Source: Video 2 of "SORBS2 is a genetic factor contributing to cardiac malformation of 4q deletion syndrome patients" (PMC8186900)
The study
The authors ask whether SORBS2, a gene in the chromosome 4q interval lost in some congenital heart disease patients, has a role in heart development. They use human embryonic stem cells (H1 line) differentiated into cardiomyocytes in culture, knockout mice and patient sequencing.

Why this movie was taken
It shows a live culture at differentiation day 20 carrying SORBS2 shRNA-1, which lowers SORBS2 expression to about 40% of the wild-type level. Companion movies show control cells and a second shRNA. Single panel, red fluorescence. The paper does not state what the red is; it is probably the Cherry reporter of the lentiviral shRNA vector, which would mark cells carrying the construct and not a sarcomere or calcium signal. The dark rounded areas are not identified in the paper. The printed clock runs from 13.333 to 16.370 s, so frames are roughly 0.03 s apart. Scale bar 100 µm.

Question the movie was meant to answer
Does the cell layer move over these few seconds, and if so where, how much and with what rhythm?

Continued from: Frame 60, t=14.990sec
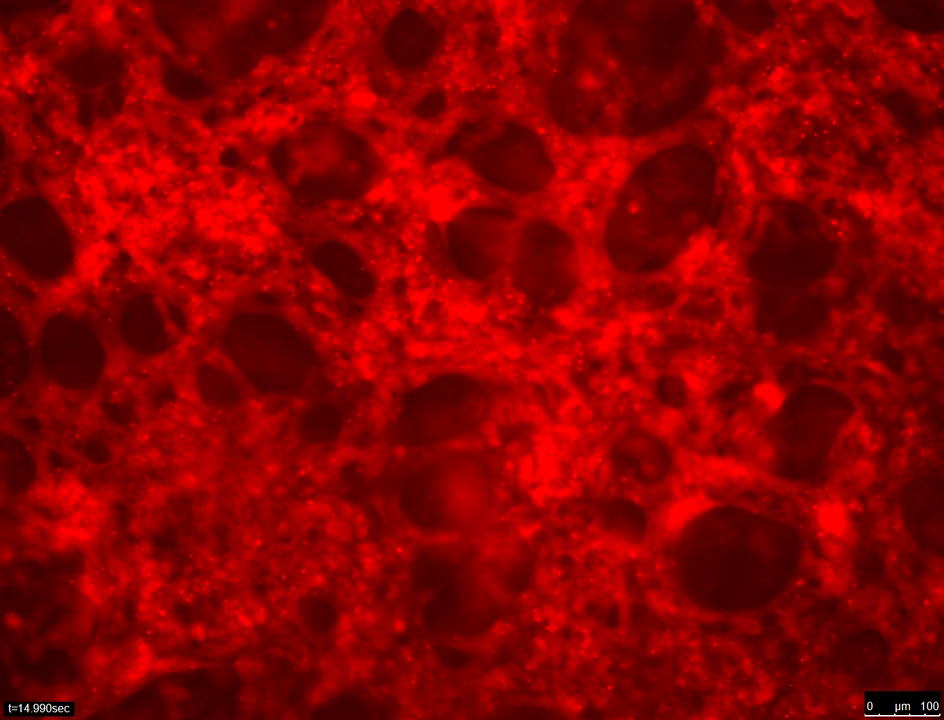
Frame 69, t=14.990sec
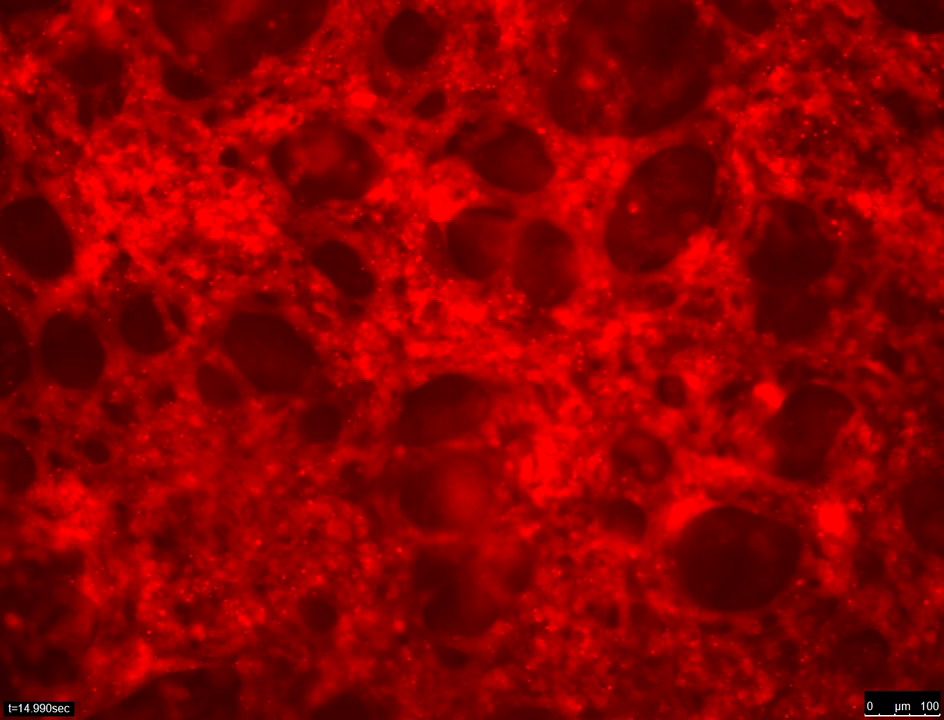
The SORBS2-depleted sheet shows nothing new. The clock holds at 14.990 s, and the rim of the large oval, the bright cell clusters flanking it and the cell band above it all keep their positions and outlines. This is almost certainly the same exposure repeated, so the count stays at seven sampled moments over 1.66 s. The slight outward shift beside the large oval can be read neither as held tension nor as a longer diastole.

So far the cells have shortened once, at 14.161 s, and recoiled by 14.438 s. A twitch of a few tenths of a second can fall mostly between exposures, so a displacement caught in one image is only a lower limit for how far the cardiomyocytes shorten. Comparing beat strength would need several contractions or faster sampling.

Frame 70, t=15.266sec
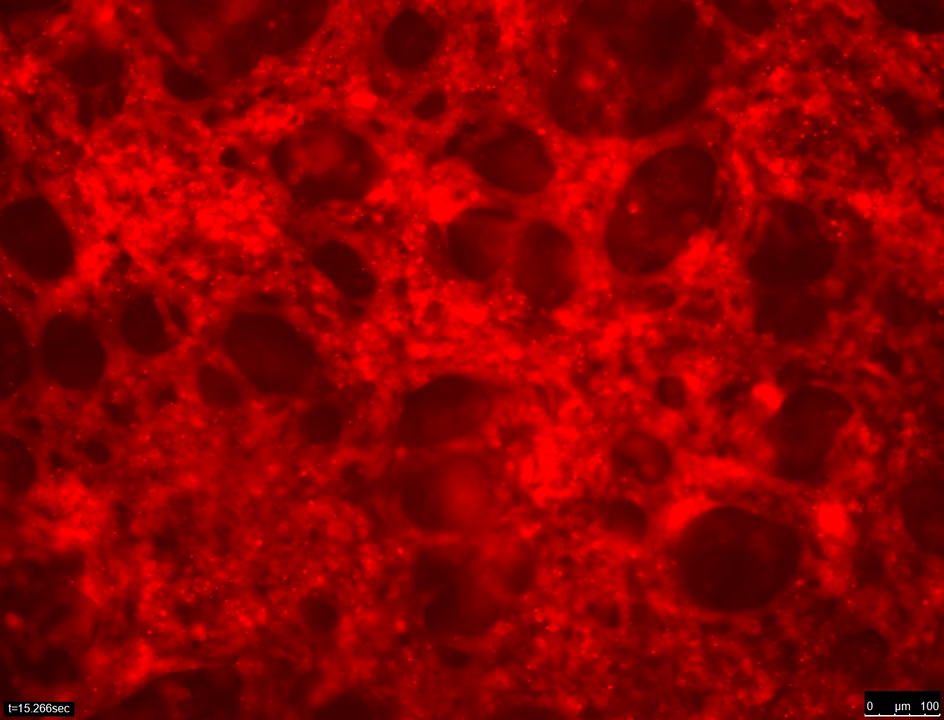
The SORBS2-depleted sheet contracts again. Tissue at the field's edge beyond the mid-sized dim area is drawn inward by up to about 3 µm, the cavities at the opposite edge move inward by about 1.5 µm, and the stacked central dim areas and the tissue below them are carried by about 1 to 1.5 µm. The typical cell moves by about 1.1 µm, and only tissue along the upper edge stays nearly still. Convergence from both sides again rules out stage drift.

This is 1.1 s after the contraction at 14.161 s, and its pattern is similar, as expected when the same coupled cardiomyocytes are excited again. The interval corresponds to about 54 beats per minute, close to the 1.06 per second reported for single cardiomyocytes from human embryonic stem cells (PMC3356329). The small outward shift beside the large oval again came one exposure earlier.

The pull remains weak, at most a few micrometres across tissue hundreds of micrometres wide.

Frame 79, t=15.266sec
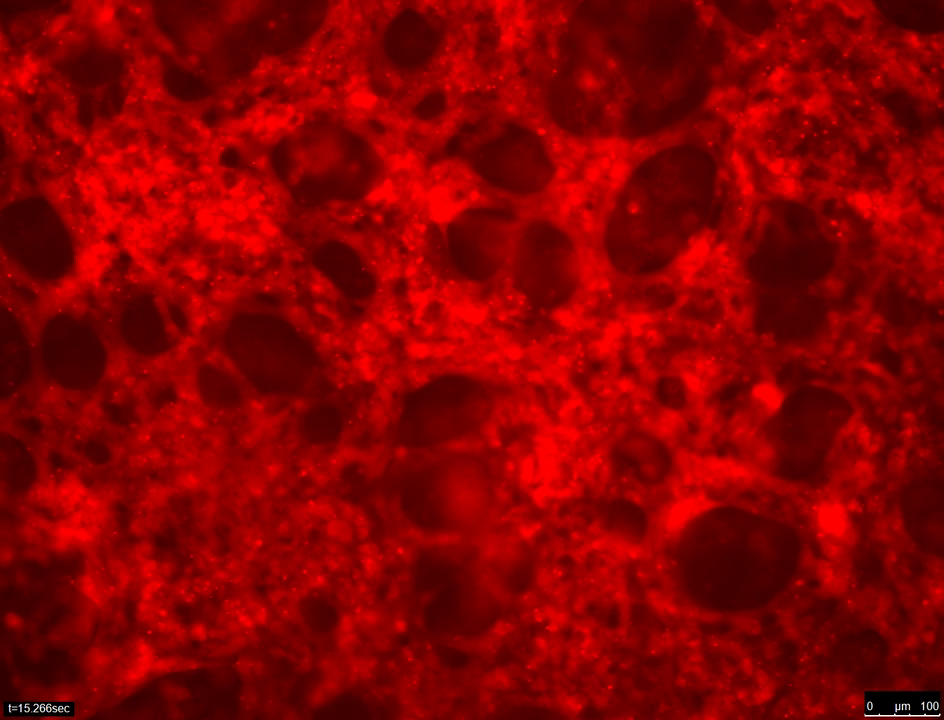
The SORBS2-depleted sheet shows nothing new. The clock holds at 15.266 s, and the bright cell clusters, the central cell band and the cavity rims on either side of it keep their positions, so this is almost certainly the same exposure repeated. The count stays at eight sampled moments over 1.93 s, and the drawn-in tissue cannot be read as cardiomyocytes holding a contraction or failing to relax.

Two contractions 1.1 s apart, with recoil after the first, make spontaneous beating the best explanation. Two beats give only one interval, so regularity is still untested. If the rhythm holds, both edges should move outward in the next exposure and be drawn inward again near 16.37 s.

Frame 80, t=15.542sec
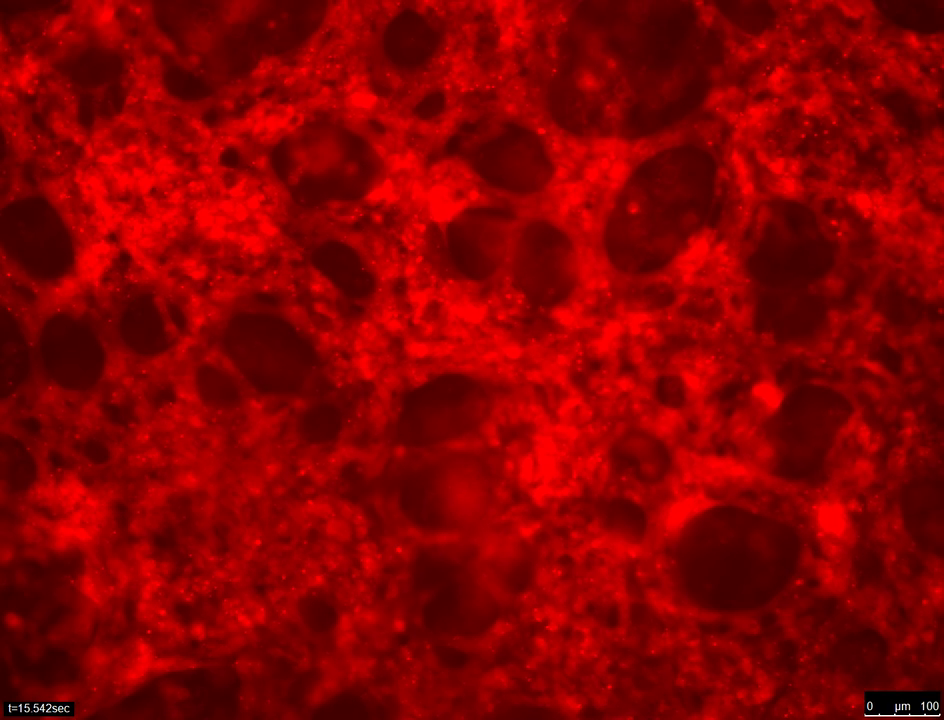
The SORBS2-depleted sheet relaxes again, less completely at one edge. The stacked central dim areas and the cell band above them move back by about 1 to 1.5 µm, and the cavities at the opposite edge by about 1.5 µm, close to their resting places. Tissue at the field's edge beyond the mid-sized dim area has released only part of its pull and still sits about 1.5 µm inward, as does the bright cluster beside that area, by about 1 µm. The cavities keep their outlines and are carried as whole pieces.

That edge was also the last to settle at 14.714 s, after the previous beat. Cells there may shorten or relax later than the rest, or slack, highly stretched tissue may spring back more slowly. Delayed electrical activation across the sheet is a third possibility, and exposures 0.28 s apart cannot separate these.

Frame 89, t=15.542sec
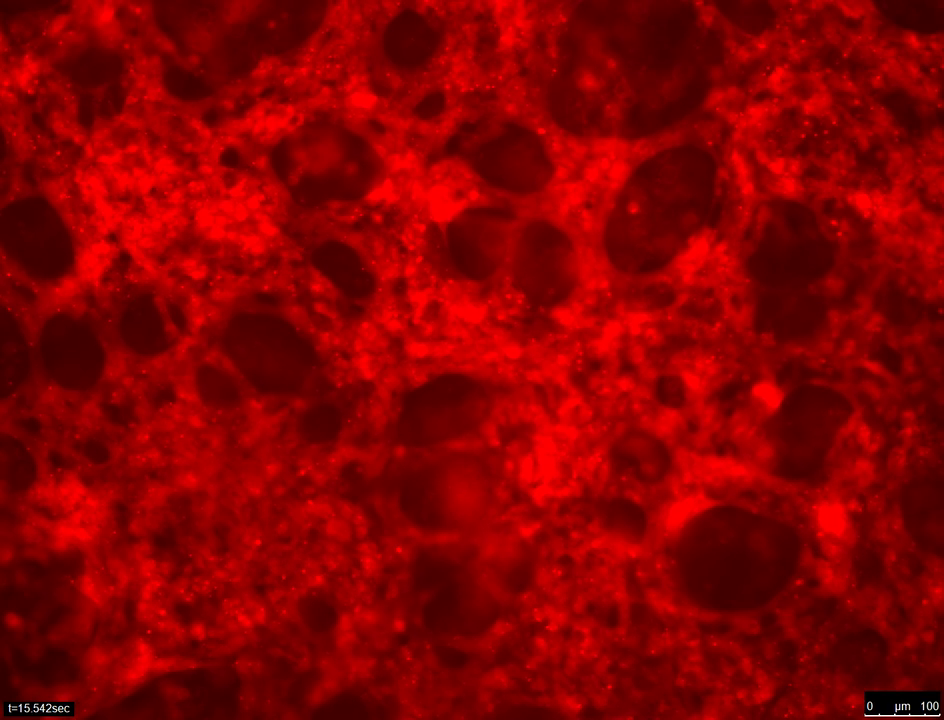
The SORBS2-depleted sheet shows nothing new. The clock holds at 15.542 s, and the cavity rims, the thin cell bridges between them and the punctate cells all keep their positions, so this is almost certainly the same exposure repeated. The count stays at nine sampled moments over 2.21 s, and the edge that is still partly drawn in cannot be read as failing to relax.

The beats so far are rhythmic in timing but small in extent. Small movement could not by itself be blamed on SORBS2 loss, because cardiomyocyte yield varies widely between stem-cell cultures, with reports from 20 to 85% (PMC9774171), and a sparse muscle population pulling on passive neighbours would also move little. That comparison needs the control and second-shRNA cultures. Three new moments remain.

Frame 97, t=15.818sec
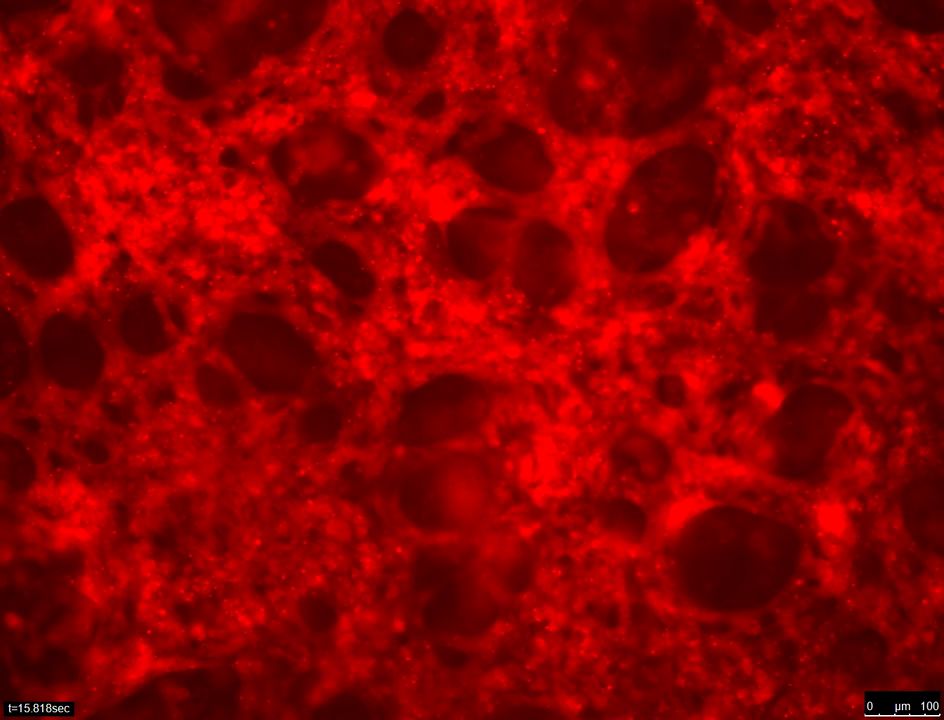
The SORBS2-depleted sheet completes its relaxation and rests. Tissue at the field's edge beyond the mid-sized dim area moves out by a further 1.5 to 2 µm, the bright cluster beside that area by about 1 µm and the upper oval's rim by just under 1 µm, while the typical cell moves by about 0.4 µm.

The whole sheet is now back where it lay at 14.714 s, the same point after the previous beat, to within about 0.1 µm for the typical cell. Such an exact return means the pull is elastic: cardiomyocytes shorten, release, and leave no lasting displacement. Creep or measurement error would not bring tissue on opposite sides back to the same places in every cycle.

Relaxation after the beat at 15.266 s was thus finished only within the second exposure, 0.55 s later, with the far edge last. If the 1.1 s interval is a rhythm, another contraction is due near 16.37 s.

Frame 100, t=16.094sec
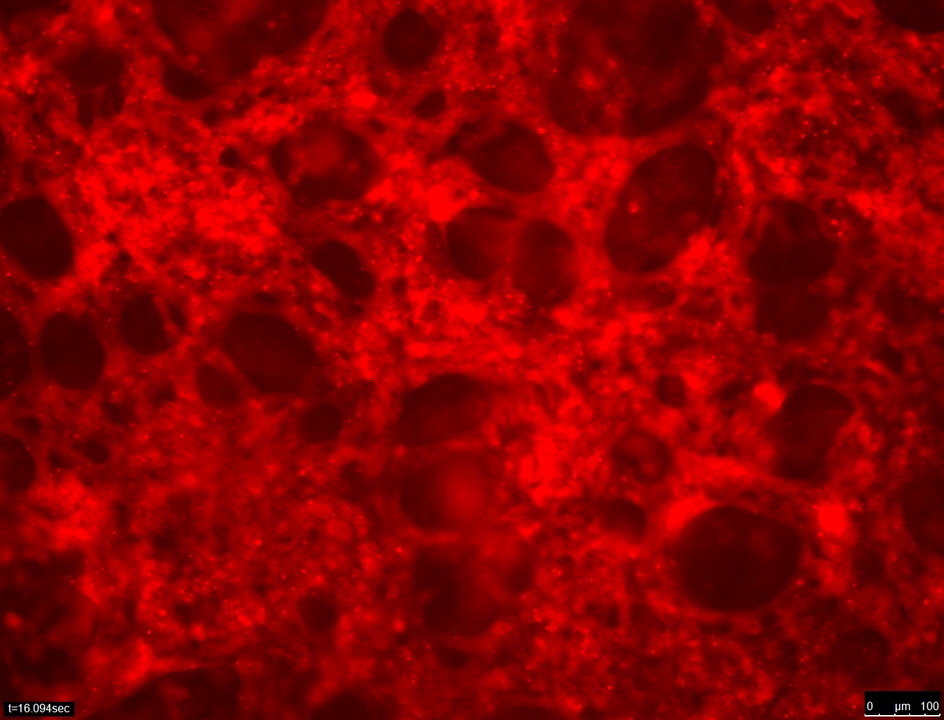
The SORBS2-depleted sheet is still close to diastolic rest, with a slight outward shift near one edge. The typical cell moves by about 0.3 µm. The tissue and outer rim beyond the mid-sized dim area, and cells around the large oval, move away from the centre by about 0.5 to 1.3 µm, and the bright cluster beside the mid-sized area follows by about 0.5 µm.

This is the third time the shift has appeared at this point in the cycle, after 13.885 and 14.990 s, each followed by contraction in the next exposure. A movement that recurs in step with the beat probably belongs to it. Cardiomyocytes just outside the field may be activated first and draw this tissue toward them, or the tissue may still be lengthening late in diastole. Without voltage or calcium signals, the source of the excitation remains a guess.

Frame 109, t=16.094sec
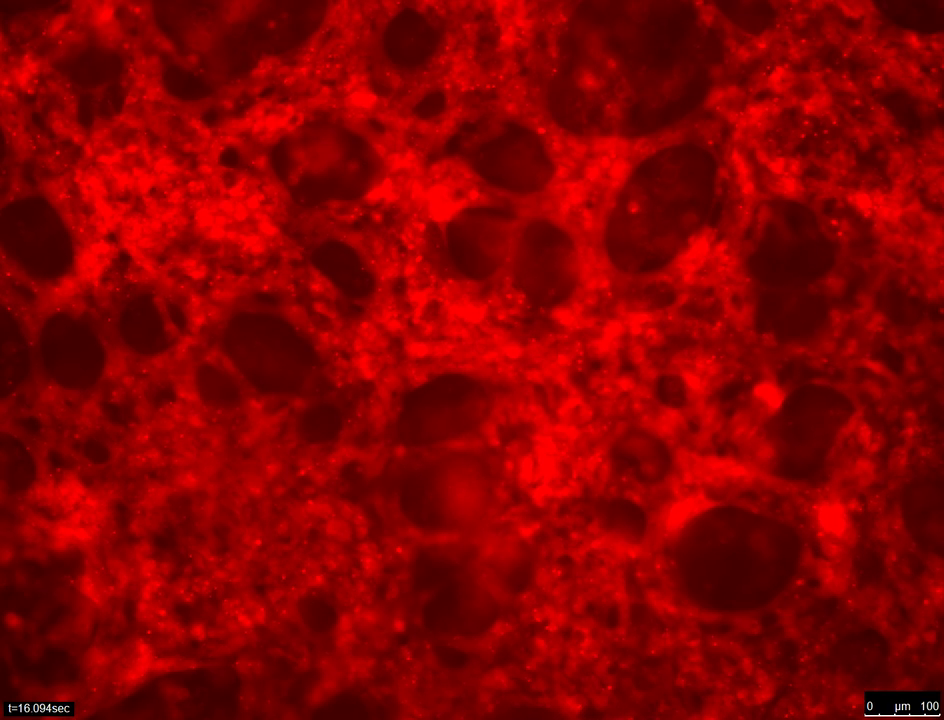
The SORBS2-depleted sheet shows nothing new. The clock holds at 16.094 s, and the rim of the upper oval, the neighbouring dim areas, the punctate cells and the bright cluster below them all keep their positions and outlines, so this is almost certainly the same exposure repeated. The count stays at eleven sampled moments over 2.76 s. The slight outward shift near the mid-sized dim area cannot be read as cardiomyocytes held in a stretched state.

Because the sheet has already beaten twice, complete failure to form cardiomyocytes or to excite them can be set aside for this field. The remaining explanations for the small movement are fewer cardiomyocytes, weaker shortening in each, or poor transmission of force to neighbours. Troponin staining would count the cardiomyocytes, and calcium imaging would show how many are excited in each beat. The one new exposure left could catch a third contraction, but not its recoil.

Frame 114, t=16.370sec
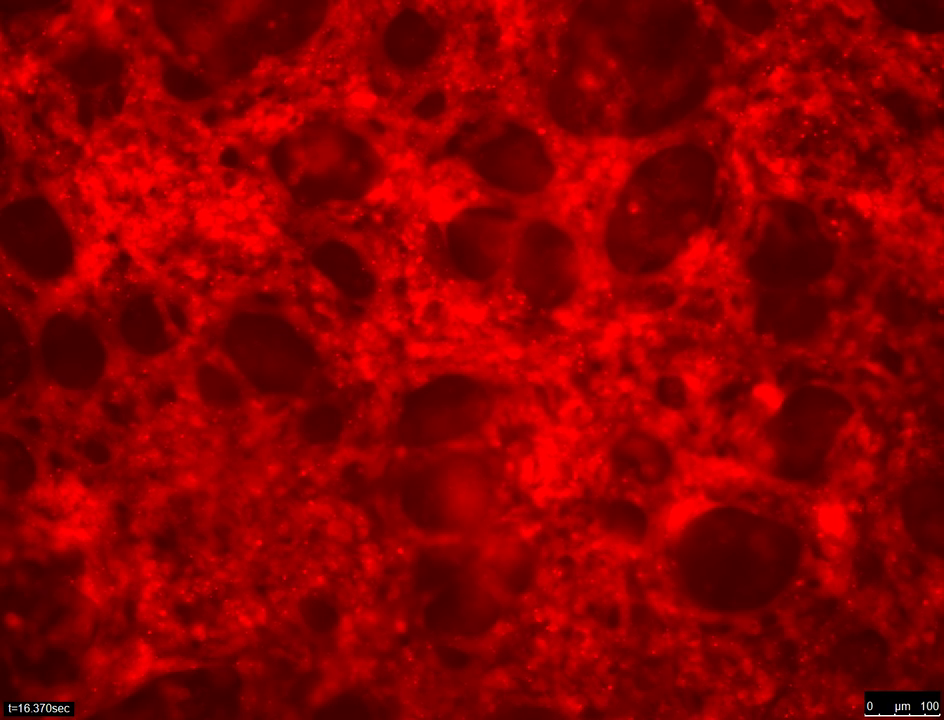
The SORBS2-depleted sheet ends the movie in a third contraction. The stacked central dim areas, the cell band above them and the tissue below are carried by about 1 to 2 µm, and the field's edge beyond the mid-sized dim area is drawn inward by nearly 2 µm. The opposite edge moves inward by less than 1 µm, so the pull is now strongest in the centre. The thin bridges neither bow nor snap, and the large cavities keep their areas to within about 2%. The exposure may have caught a slightly different moment of the twitch, or the beats may vary. No later image shows the recoil.

Contractions at 14.161, 15.266 and 16.370 s are spaced 1.1 s apart, about 54 per minute, with full recoil between them. Twelve exposures over 3.04 s therefore show a rhythmic, nearly field-wide beat with a typical displacement of only 1 to 1.5 µm and at most 3 to 4 µm. A beat near 2.7 per second would look the same at this sampling but would be unusually fast. Linking the small amplitude to SORBS2 needs comparison with controls and the second shRNA.

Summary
Human stem cells after 20 days of cardiac differentiation form a dense, probably multilayered sheet, with SORBS2 cut to about 40% of normal. Known physiology says excitation spreads between cardiomyocytes through gap junctions, calcium triggers sarcomere shortening, and adhesions drag attached cells along. The probable Cherry reporter shows only that movement, not voltage or calcium.

Twelve distinct exposures, 0.276 s apart, cover 13.333 to 16.370 s, and the sheet beats weakly through them. At 14.161, 15.266 and 16.370 s most of the field is displaced, with opposite edges drawn toward each other. By 14.438 and 15.542 s most of it has recoiled, one edge settling last, and at 14.714 and 15.818 s it rests in the same place to within about 0.1 µm. The first exposures probably show the tail of an earlier beat. A small outward shift near the large oval comes one exposure before each contraction.

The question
Yes, the layer moves, and rhythmically. Contractions are 1.1 s apart, about 54 per minute, near the 1.06 beats per second reported for single embryonic-stem-cell-derived cardiomyocytes (PMC3356329). Three sampled contractions give only two intervals, and a rhythm near 2.7 per second would look the same at this sampling, though that would be unusually fast. The typical cell moves 1 to 1.5 µm, and cells at one edge up to 3 to 4 µm; tissue along the upper edge hardly moves. The large cavities change area by no more than about 2%, so their rims are mostly carried along.

The companion movies put this in scale. In the control field, the typical cell moves about 15 µm between extreme positions, roughly ten times more, with a cycle near 0.9 s. In the second-shRNA field it moves just under 2 µm, with strong contractions about 1.7 s apart. Both knockdowns therefore show a small mechanical beat, which makes an off-target effect of one shRNA less likely. With one field each, culture variation remains possible, and movement alone cannot separate few cardiomyocytes from weak shortening or poor force transmission.

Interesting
1. The outward shift near the large oval recurs before each contraction, at 13.885, 14.990 and 16.094 s, and the edge beyond the mid-sized dim area relaxes last. Excitation may enter from cells outside the field and cross the sheet slowly. Confidence is low at this sampling; late lengthening of the tissue would look similar. Fast voltage or calcium imaging with displacement tracking would test it.

2. Some cavities contain hazy signal, and thin cell bridges separate others. The second-shRNA field has similar rounded dim areas, while the control field shows a more continuous sheet. Cells may roof fluid-filled lumens, perhaps made by non-cardiac epithelium if differentiation was diverted. This is a guess from one field per condition. Confocal stacks with epithelial, endodermal and cardiac markers, compared with controls, would test it.

3. Reporter brightness differs strongly between cell clusters, and fine bright puncta are scattered through the sheet. Both features also appear in the control, so neither is specific to SORBS2 loss. Construct dose or silencing could make knockdown mosaic, while sheet thickness or cell death could also contribute. Puncta could be Cherry persisting in lysosomes. Sorting cells by brightness to measure SORBS2, plus LAMP1 and viability staining, would separate these.

